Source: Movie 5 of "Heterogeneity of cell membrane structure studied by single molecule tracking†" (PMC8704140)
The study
The authors image single fluorescently labelled membrane proteins by TIRF microscopy in cultured cells and live tissue slices, track them, and use their movement to estimate local membrane viscosity.

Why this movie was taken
It is the zebrafish heart-slice example. A freshly cut slice of zebrafish heart was labelled with Cy3B-telenzepine, a tight-binding fluorescent ligand of M2 muscarinic receptors, and held against the coverslip at 23 °C. Each spot is meant to be a labelled receptor on the cardiomyocyte surface; the display is in false colour, apparently for brightness. Imaging was at 50 frames per second; playback is stated as half real time. The printed clock runs from 0 to 20.01 s. Analysis maps are inserted at the end: a trajectory map is stated, and the last frame looks like a grid of about 1 µm squares coloured by lateral diffusion coefficient (colour key not shown). Scale bar 2 µm.

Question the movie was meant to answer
How do individual receptors move on the surface of cells in living heart tissue, and how does their mobility compare from place to place?

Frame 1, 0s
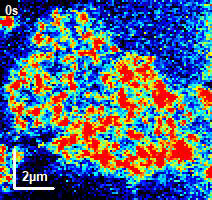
The surface of heart muscle is pressed against glass here, carrying M2 muscarinic receptors, the G-protein-coupled receptors that let vagal acetylcholine slow the heart. From other work, activated M2 releases Gi subunits; their Gβγ opens GIRK potassium channels while Gαi lowers cAMP. Telenzepine is an antagonist, so the tagged receptors should be held inactive, and the experiment probes how they travel in the membrane rather than how they signal. Receptors spanning a fluid bilayer are driven by thermal motion, slowed by lipid viscosity, crowding, and possibly cytoskeletal fences or binding partners.

At the start, Cy3B-telenzepine is dense over a sharply bounded area roughly 9 µm across, probably the membrane of one or more cells that lies within the roughly 100 nm TIRF layer; mouse heart slices show similar cell footprints (PMC3605596). The dim surroundings may be membrane lifted off the glass or gaps between cells. Label is uneven, with the heaviest accumulation along one side of this footprint. Many bright patches span 0.5–1 µm, larger than a single diffraction-limited molecule, so they probably combine several receptors, though close membrane contact, folds or tissue autofluorescence could contribute. One 20 ms exposure cannot yet say which receptors are mobile, or how many cells share this footprint.

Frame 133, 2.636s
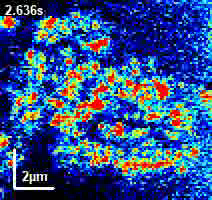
The labelled M2 receptors are moving sideways within the cell surface, because the bright patches reshuffle inside an outline that largely holds. Averaged over these seconds, the label resolves into two membranes, roughly 7 by 4 µm and 7 by 6 µm, facing each other across a diagonal strip about 0.3 µm wide that carries only about half the signal. They could be two neighbouring cells or two contacts of one cell.

The pattern loses more than half of its correlation within about 0.1 s, and its spread fits diffusion near 0.3–0.5 µm²/s in both membranes. Most patches are therefore probably chance crowding of mobile receptors rather than stable clusters, folds or autofluorescence. In mouse heart slices M2 diffuses freely at about 0.6 µm²/s at 23 °C, without clustering (PMC3605596). One spot off the footprint barely moves, perhaps an anchored receptor or trapped dye.

Signal also thins, opening dark gaps by 2.6 s. Cy3B photobleaching is the likeliest cause: receptor internalisation usually takes minutes, and tight-binding telenzepine should leave slowly.

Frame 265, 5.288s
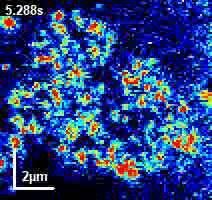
The M2 receptors go on mixing sideways, and fewer of them now report. By 5.3 s many merged patches have given way to separate spots about 0.4–0.5 µm wide, nearer the size of a single fluorophore's image, as expected if bleaching leaves fewer dyes to overlap.

The two membranes do not behave alike. Pattern spread fits roughly 0.5 µm²/s in the smaller membrane, which bears the upper lobe, but about 0.25 in the larger one. In the larger membrane the middle also darkens faster than the margin: signal nearly even at first is about three times stronger at the margin by 2.4–4 s, producing the sparse lower-middle zone. Bleaching with resupply explains this well, since unbleached receptors can diffuse in from membrane beyond the TIRF layer and reach only about 1 µm inward before they bleach. Membrane lifting in the middle or receptor exclusion remain possible.

A bright patch at the lower margin stays put from about 4.4 to 5.3 s, perhaps slowed receptors or a fold stacking membrane. The isolated off-footprint spot remains fixed, arguing against fast specimen drift.

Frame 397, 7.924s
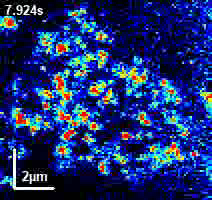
The M2 receptors keep redistributing across the muscle-cell membranes, and their local crowding now looks short-lived even where it had seemed stable. The lower-margin patch lingers with a changing shape until about 6.6 s, thins to a loose arc by 7.5 s and has dispersed by 7.9 s. That weakens a fixed membrane fold. Receptors may be delayed there for a second or two, perhaps by cytoskeletal fences or crowding, but unbleached receptors entering along the margin could also keep a patch bright while its members change.

The lower-middle sparse zone stays poor in receptors but is not sealed off: at 7.9 s separate spots lie within it, arguing against complete exclusion or permanent detachment. Its position well inside the larger membrane still fits bleaching that outpaces resupply. Elsewhere, dark gaps continue to open between compact spots, consistent with ongoing bleaching.

A second spot, at the far edge beside the footprint, also holds its position, like the first. With the outline broadly preserved, these fixed spots give no sign of contraction carrying the receptors, though samples 0.44 s apart could miss brief twitches.

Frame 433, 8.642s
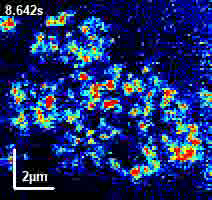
The M2 receptors rearrange on a very short time scale. Many patches about 0.5 µm across change shape or vanish within 0.12 s; if movement alone did this, the diffusion coefficient would be near 0.5 µm²/s. Blinking and photon noise could exaggerate the turnover.

A dark gap crossing the smaller membrane, below its upper lobe, is bridged by receptors on its inner side at 8.53 s and mostly empty there again at 8.64 s, so it is unlikely to be a lasting break in that membrane or a fixed fence. It is separate from the diagonal strip between the two membranes, which stays dim throughout.

Some places hold more label. The lower corner of the larger membrane stays crowded while its pattern changes inside, and an arc along its upper flank lasts from about 8.2 to 8.5 s before breaking into spots. Both lie on the margin, where unbleached receptors would enter first, so resupply may explain them; slowed receptors, or membrane closer to the glass, would look similar. The off-footprint spot remains fixed, so drift is not the cause.

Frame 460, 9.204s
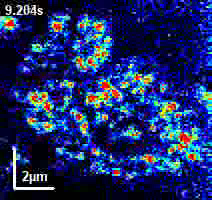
One group of M2 receptors holds its place briefly while its neighbours rearrange. A compact spot on the lower margin stays within about 0.1–0.2 µm from 8.64 to 8.81 s, whereas free diffusion at 0.3 µm²/s would typically carry a receptor about 0.45 µm. Roughly one freely diffusing receptor in five would move this little by chance, so the spot does not by itself show a separate slow class. Its surroundings become a streak along the margin by 8.92 s and break up by 9.20 s, as if a brief confinement ended, although different receptors replacing one another would look similar.

The central patch and lower corner stay crowded while their internal pattern changes, probably because receptors exchange through regions that slow them, sit closer to the glass or receive fresh unbleached receptors. The lower-middle sparse zone is widest near 9.09 s, yet a small cluster lies in it at 9.20 s, so receptors can still enter; video compression may exaggerate its emptiness. The bridge to the upper lobe fills again, then thins.

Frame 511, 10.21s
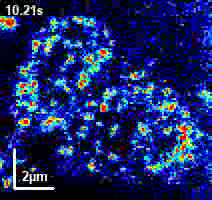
The M2 receptors empty one crowded region while another stays full, so not all crowding reflects a lasting property of the membrane. The central patch changes pattern but stays dense until about 9.84 s, then thins to separate spots by 10.21 s. That weakens my idea that its membrane holds receptors back; a temporary excess of mobile receptors may suffice. The lower corner stays crowded throughout, making slower diffusion or closer contact with the glass more likely there.

The compact cluster in the upper lobe loosens after 9.53 s, and labelled receptors line more of the outer flank by 10.04 to 10.21 s, reconnecting the lobe with the rest of the footprint. I cannot tell whether the cluster supplied them. Receptors may be pausing at this border, or the membrane may be curving there and overlapping in projection, but a chance arrangement is also possible. The fixed off-footprint spot holds its place, so this redistribution is not specimen drift.

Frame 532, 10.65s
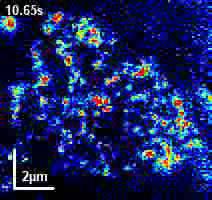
The M2 receptors loosen their tightest crowding, so even the lower corner now looks like a place receptors pass through rather than a fixed cluster. The dense core there breaks into scattered spots by 10.4 s and spreads over a wider area. That area stays well populated, so slower diffusion, closer glass contact or resupply along the margin remains possible.

Receptors along the outer flank also thin by 10.65 s, which weakens my suggestion that they pause at this border. A diagonal file about 3 µm long appears near 10.3 s and has dissolved within about 0.1 s. It runs along the inner edge of the smaller membrane, beside the dim strip that faces the larger one, so the receptors are briefly tracing the border of their own membrane rather than a line across a continuous surface. Chance alignment along that edge is the simplest cause, because no file persists.

In the centre, a compact cluster stays within roughly 0.3 µm from 10.40 to 10.65 s, while the gap below the upper lobe widens and then refills. Receptors in the centre may be transiently confined, though exchange among mobile receptors could look the same. The off-footprint spot holds still.

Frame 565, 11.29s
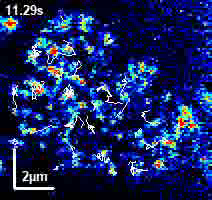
The paths of individual M2 receptors can now be read, because the authors' tracking lines appear at 10.88 s, and they cover very different distances. Some are already about 1 µm long when first drawn, so they include earlier movement. One receptor left of centre keeps retracing a patch about 0.5–0.7 µm wide until 11.29 s, whereas another track nearby stretches over more than 1 µm. A third dwells at the outer margin until about 11.16 s, then its track extends roughly 1 µm along that edge. This could be escape from a brief corral of cytoskeleton or crowded proteins, but a random walk at one diffusion coefficient also gives both compact and stretched paths, and crowding can make the tracking join different receptors.

Tracks also run in the lower-middle sparse zone, confirming that receptors can occupy it. The lower corner, still crowded at 10.85 s, has thinned to a few spots, favouring passage over a permanent trap. Many spots carry no track, including the fixed off-footprint one, so the lines are only a sample of the receptors.

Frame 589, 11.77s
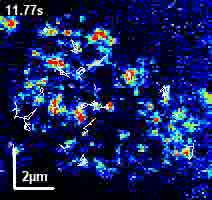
The M2 receptors keep exploring the membrane at unequal speeds. The compact path left of centre stays in its 0.5-0.7 µm patch until 11.45 s, then ends by 11.52 s without spreading, probably because the dye bleached or tracking was lost. Over about half a second that is roughly what free diffusion near 0.1 µm²/s would cover, so it needs slow movement but not necessarily a corral. The receptor tracked along the outer margin now appears to turn inward by nearly 1 µm, so the edge did not hold it.

Some paths contain straight segments approaching 1 µm. A receptor at 0.5 µm²/s typically moves only 0.2 µm per 20 ms exposure, so these may be links between different receptors, and I would trust the longest tracks least.

Near the upper flank, an island about 1 µm wide condenses by 11.45 s, loosens by 11.62 s and tightens again by 11.77 s. Receptors may be loosely retained there, or the membrane may touch the glass more closely.

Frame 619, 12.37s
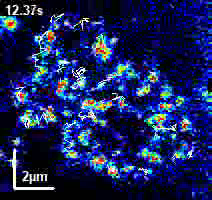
The M2 receptors mostly wander locally, and one path shows slow exploration well. The receptor near the centre loops over about 0.5 µm until 11.98 s, then its track extends to roughly 1 µm by 12.16 s. That is compatible with free diffusion near 0.1–0.2 µm²/s, so no corral need have opened. A second receptor, nearer the sparse zone, stays within about 0.5–0.9 µm for half a second before its track ends, probably through bleaching or tracking loss.

The zigzags along the upper-left and lower-left margins, 1.4–1.8 µm long, appear between 12.26 and 12.37 s. At 0.5 µm²/s a receptor typically covers 0.5 µm in that time, so these are more likely links between neighbours than fast travel along the edge.

The island near the upper flank fades by 11.98 s and gives way to a loose diagonal band, weakening my suggestion of retention. By 12.37 s receptors ring the lower-middle zone, leaving about 2 µm sparsely occupied. The ring follows the margin of the larger membrane, as expected if fresh receptors enter there and bleach before reaching the middle, though the middle may also sit farther from the glass.

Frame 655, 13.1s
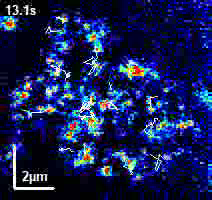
The M2 receptors give their clearest case yet of slow, local exploration. A receptor just left of centre has covered about 0.9 by 0.4 µm at 12.37 s and extends its path by roughly 0.6 µm by 12.49 s, yet its track still fits within about 1 µm at 13.1 s, mostly recrossing the same membrane. A free random walk over these 0.7 s would span about 0.6 µm at 0.1 µm²/s, 1 µm at 0.3 and 1.3 µm at 0.5, so 0.3 or less fits and no fence is required. Just below, a second track stays within 0.3–0.5 µm from 12.62 to 12.97 s, also slow but too brief to prove confinement.

The receptor ring around the lower-middle zone loosens by 12.62 s, and a spot occupies that zone at 12.49 s, so its exact shape is transient. Averaged over these seconds, however, the margin of the larger membrane stays brighter than its middle, which fits resupply from outside better than chance alone. Sparse membrane nearer the upper lobe is partly refilled by 13.1 s.

The off-footprint spot remains bright and fixed after 13 s, making an aggregate or autofluorescent particle likelier than one anchored receptor.

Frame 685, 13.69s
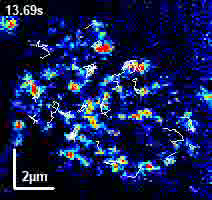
The M2 receptors show that a dim stretch of membrane need not be empty. In the upper lobe, a central gap dark until about 13.4 s holds many weak spots by 13.61 s, then signal along the lobe's outer left side nearly vanishes by 13.69 s. Even at 0.5 µm²/s receptors typically move only 0.4 µm in 0.08 s, too little to clear a region over 1 µm wide, and a track still crosses the darkened part. Blinking, noise or compression probably hides some receptors, so I made too much of short-lived gaps earlier.

Slow exploration recurs: one path at the lobe's base stays within about 0.6 µm from 13.38 to 13.69 s, compatible with roughly 0.1 µm²/s. The slow track left of centre has gone by 13.21 s, probably through bleaching or tracking loss.

The upper-flank island stays populated throughout and carries looping tracks from 13.38 s, partly reviving my idea of loose retention there, though closer glass contact would also brighten it.

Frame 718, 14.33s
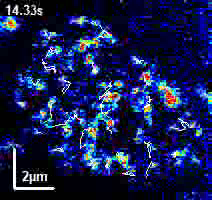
One M2 receptor near the centre of the footprint covers more membrane than the slow walkers followed earlier. Its path is under 1 µm long at 13.69 s, grows to about 1.6 µm by 13.93 s, then mostly recrosses the newly entered membrane until 14.33 s. Free diffusion near 0.5 µm²/s would typically give about 1.1 µm over this interval, so no directed transport is needed, although crowding could have linked two receptors. The path along the left side reaches about 2 µm by 14.02 s with long, nearly straight stretches, and I trust it less.

Receptors are tracked again by 14.25 s on the darkened left side of the upper lobe, supporting fluctuating visibility over real clearance. A path also runs from the lower-middle sparse zone toward the lower margin.

The upper-flank island thins by 14.33 s, while a compact patch farther along that flank, visible from 14.02 s, shifts about 0.5 µm and brightens. Crowding there is evidently movable, weakening retention at a fixed site. The off-footprint spot stays fixed.

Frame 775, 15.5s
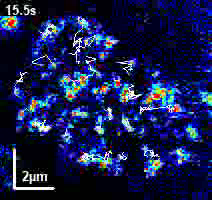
The M2 receptors combine slow local wandering with apparent jumps that diffusion cannot explain. A receptor left of centre keeps recrossing an area that grows to only about 0.9 µm by 14.94 s, again fitting roughly 0.1-0.2 µm²/s. Near the flank, by contrast, a compact track at 15.14 s gains a nearly straight stretch of about 1 µm by 15.3 s, then a second compact zone. If that stretch is one 20 ms step, it would imply about 10 µm²/s, so the tracking probably joined two slow receptors.

The compact patch on the upper flank spreads by 14.74 s into a band several micrometres long following the border, breaks up around 15.3 s, and a crowded island re-forms there by 15.5 s. Receptors may be slowed at this edge or the membrane may curve there, partly reviving that idea. At the base of the upper lobe, another cluster stays within about 0.3 µm from 14.53 to 15.14 s, then crowding shifts inward, suggesting brief retention or receptor exchange.

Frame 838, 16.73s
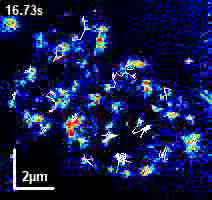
Three M2 receptors in sparse lower membrane show slow local wandering, with few neighbours to confuse the tracking. One near the lower margin recrosses a core about 0.6 µm wide from 15.94 to 16.73 s, with only a short excursion toward the edge. A second holds to about 0.5 µm until 16.34 s, then spreads to 0.9 µm; a third retraces about 0.8 µm until 16.53 s. Free diffusion at 0.1 µm²/s would typically displace a receptor 0.6 µm over 0.8 s, so slow motion suffices for the latter two, while the first is slower still or briefly confined.

Such sustained tracks place this membrane within TIRF reach, weakening my suggestion that it sits too far from the glass.

Along the left margin, by contrast, a path gains over 1.5 µm in 0.2 s, probably from mislinked receptors. The upper-flank island shifts and disperses by 16.34 s, again arguing against permanent retention, whereas one side of the upper lobe stays crowded while its pattern changes.

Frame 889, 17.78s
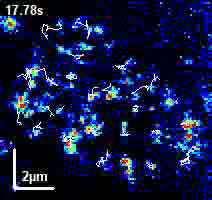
The slowest M2 receptor followed so far keeps to its patch near the lower margin for over a second. From 15.94 to 17.09 s it mostly recrosses a core about 0.6 µm wide, and its track is gone just afterwards. Free diffusion at 0.3 µm²/s would typically displace it about 1.2 µm in that time, and even 0.1 µm²/s would trace a wider area, so slower motion or brief confinement looks likelier. Its two slow neighbours also lose their tracks by 17.26 s, probably through bleaching or tracking loss. Such long tracks favour slow receptors in sparse membrane and may under-represent fast ones.

Crowding recurs at familiar places. The upper-flank island tightens to about 1 µm by 17.09 s and loosens by 17.47 s, while the lower corner becomes dense again by 17.62 s. Both lie on the margin of the larger membrane, which stays brighter than its middle, so repeated gathering may simply mark where unbleached receptors enter; weak retention or closer glass contact is also possible. The branching path along the left margin, nearly 2 µm across at 17.78 s, probably combines several receptors.

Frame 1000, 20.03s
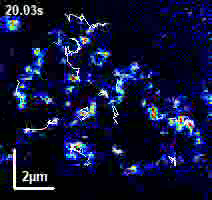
The M2 receptors still mix as live imaging ends, and neighbouring places gather and lose them without becoming permanent traps. At the base of the upper lobe, one track appears by 18.9 s and still fits within about 1 µm at 19.62 s. Another, inward of the upper flank, grows to about 1.2 µm over the same time. Both are compatible with free diffusion near 0.1–0.3 µm²/s, so neither needs a fence. The moving pattern as a whole still spreads faster in the smaller membrane than in the larger, by roughly 1.7-fold.

A compact cluster in the lower left stays within about 0.8 µm from 17.78 to 18.9 s, then breaks up by 19.26 s, through slow receptors or exchange among them. The lower corner thins by 18.5 s and crowds again at nearly the same place by 20.03 s, while the middle of the larger membrane is now almost empty, again favouring entry from the margin over a special trap. The roughly 1 µm straight stretch along the lower-left margin at 20.03 s probably joins two receptors. The off-footprint spot and the outer edges have together crept only about 0.2–0.3 µm since the start, a slow specimen drift that cannot explain receptor motion.

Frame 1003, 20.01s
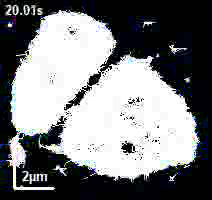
The M2 receptors visited nearly all of two membrane areas during the 20 s but rarely crossed a narrow strip between them. This is the accumulated trajectory map rather than a new moment: tracks fill one area about 7 by 4 µm and another about 7 by 6 µm, separated by a diagonal gap mostly 0.2–0.6 µm wide. The few marks bridging it may be mislinked tracks or localisation error. The same strip was dim in the receptor signal from the first seconds, so it is no product of tracking. Two neighbouring cells would explain it, since receptors cannot pass between separate membranes, but one cell touching the glass in two places, or a diffusion barrier, is also possible. The gap below the upper lobe has filled with tracks, as expected for a passing gap within one membrane. A third, much smaller tracked patch lies beside the pair.

The lower-middle zone shrinks to a hole about 0.6 µm wide, so receptors reached most of it at some time. Because overlap saturates the map, it shows coverage, not speed or how sparse the zone became. The off-footprint spot yields only a compact mark about 0.2 µm wide, confirming that it does not diffuse.

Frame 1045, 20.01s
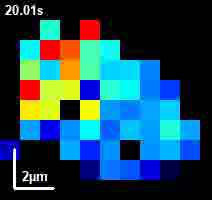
The M2 receptors diffuse faster in the smaller, upper-left membrane than in the larger, lower-right one. In both the finer map that appears first and the coarse grid of diffusion coefficients, the upper-left area mostly reads middle to high and the lower-right area low to middle. The colour key is missing, but the spreading of the receptor pattern gives the same order independently, at roughly 0.5 and 0.3 µm²/s, bracketing a range that reaches down from the 0.6 reported for M2 in mouse heart slices at 23 °C (PMC3605596). The finer map changes abruptly along the strip that receptors rarely crossed. That strengthens the case for two neighbouring cells, although a barrier within one cell could also separate such domains.

The slower membrane may be more viscous, through lipid composition or protein crowding, or more obstructed by cytoskeleton. Mislinked tracks could inflate some values, since many suspect straight jumps lay along the left margin. Single squares differ sharply even within an area, so I would trust the regional contrast more. Blank squares at the strip and the lower-middle hole probably had too few usable tracks.

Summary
M2 muscarinic receptors, which let vagal acetylcholine slow the heart, move laterally in cardiomyocyte membrane pressed against glass. Telenzepine, an antagonist, should hold them inactive, so the movie reports transport rather than signalling. At 0 s the label is dense and overlapping, and from the first seconds it divides into two membranes across a dim strip. By 5–9 s fewer spots remain, probably because Cy3B bleaches, and the middle of the larger membrane darkens more than its margin. Most crowded patches form and disperse within about a second. The spreading pattern fits roughly 0.5 µm²/s in the smaller, upper-left membrane and 0.3 in the larger; M2 in mouse heart slices moves at about 0.6 at 23 °C (PMC3605596). From 10.88 s, drawn tracks show many receptors recrossing 0.5–1 µm of membrane. One, from 15.94 to 17.09 s, was slower or briefly confined. Straight jumps near 1 µm probably link different receptors. I saw no clear directed transport. The final maps (20.01 s) show the same two membranes with different mobility.

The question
The movie answers well for regions, less for single receptors. Receptors mostly wander as free diffusion predicts, best shown by the tracks at 12.37–13.1 s; brief crowding usually disperses without permanent trapping. Mobility varies by place: the upper-left membrane is faster, by about 1.5–2-fold, both in the diffusion maps and in the spreading of the raw pattern, which needs no colour key. My coefficients are approximate. Dense labelling, mislinked tracks and few tracks per square limit finer comparison, so single squares deserve little trust. Mobility alone also cannot separate lipid viscosity from crowding or cytoskeletal obstruction.

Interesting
First, the two membranes meet at a strip mostly 0.2–0.6 µm wide that tracks rarely cross, and mobility changes there. They may be neighbouring cells, or domains of one cell. I am confident of the strip and the contrast, less of the cause. A membrane dye plus a junction marker, or photobleaching one side and watching for recovery, would test this.

Second, label becomes concentrated at the margin of the larger membrane, from nearly even at 0 s to about threefold by 2.4–4 s. Unbleached receptors diffusing in from membrane outside the TIRF layer would do this, and also explain crowding that returns at the lower corner (0, 9.2, 17.6 and 20.03 s) and upper flank without any trap. Confidence is moderate; the middle lifting from the glass would look similar. Lower laser power should weaken the gradient if bleaching makes it.

Third, one receptor near the lower margin stayed in a 0.6 µm core for over a second, where 0.3 µm²/s predicts about 1.2 µm. The lowest grid squares lie on that margin too, but the pattern there spreads no more slowly than elsewhere in that membrane, so this may be one briefly corralled receptor rather than a slow region; confidence is low. Tracking before and after actin disruption would help.

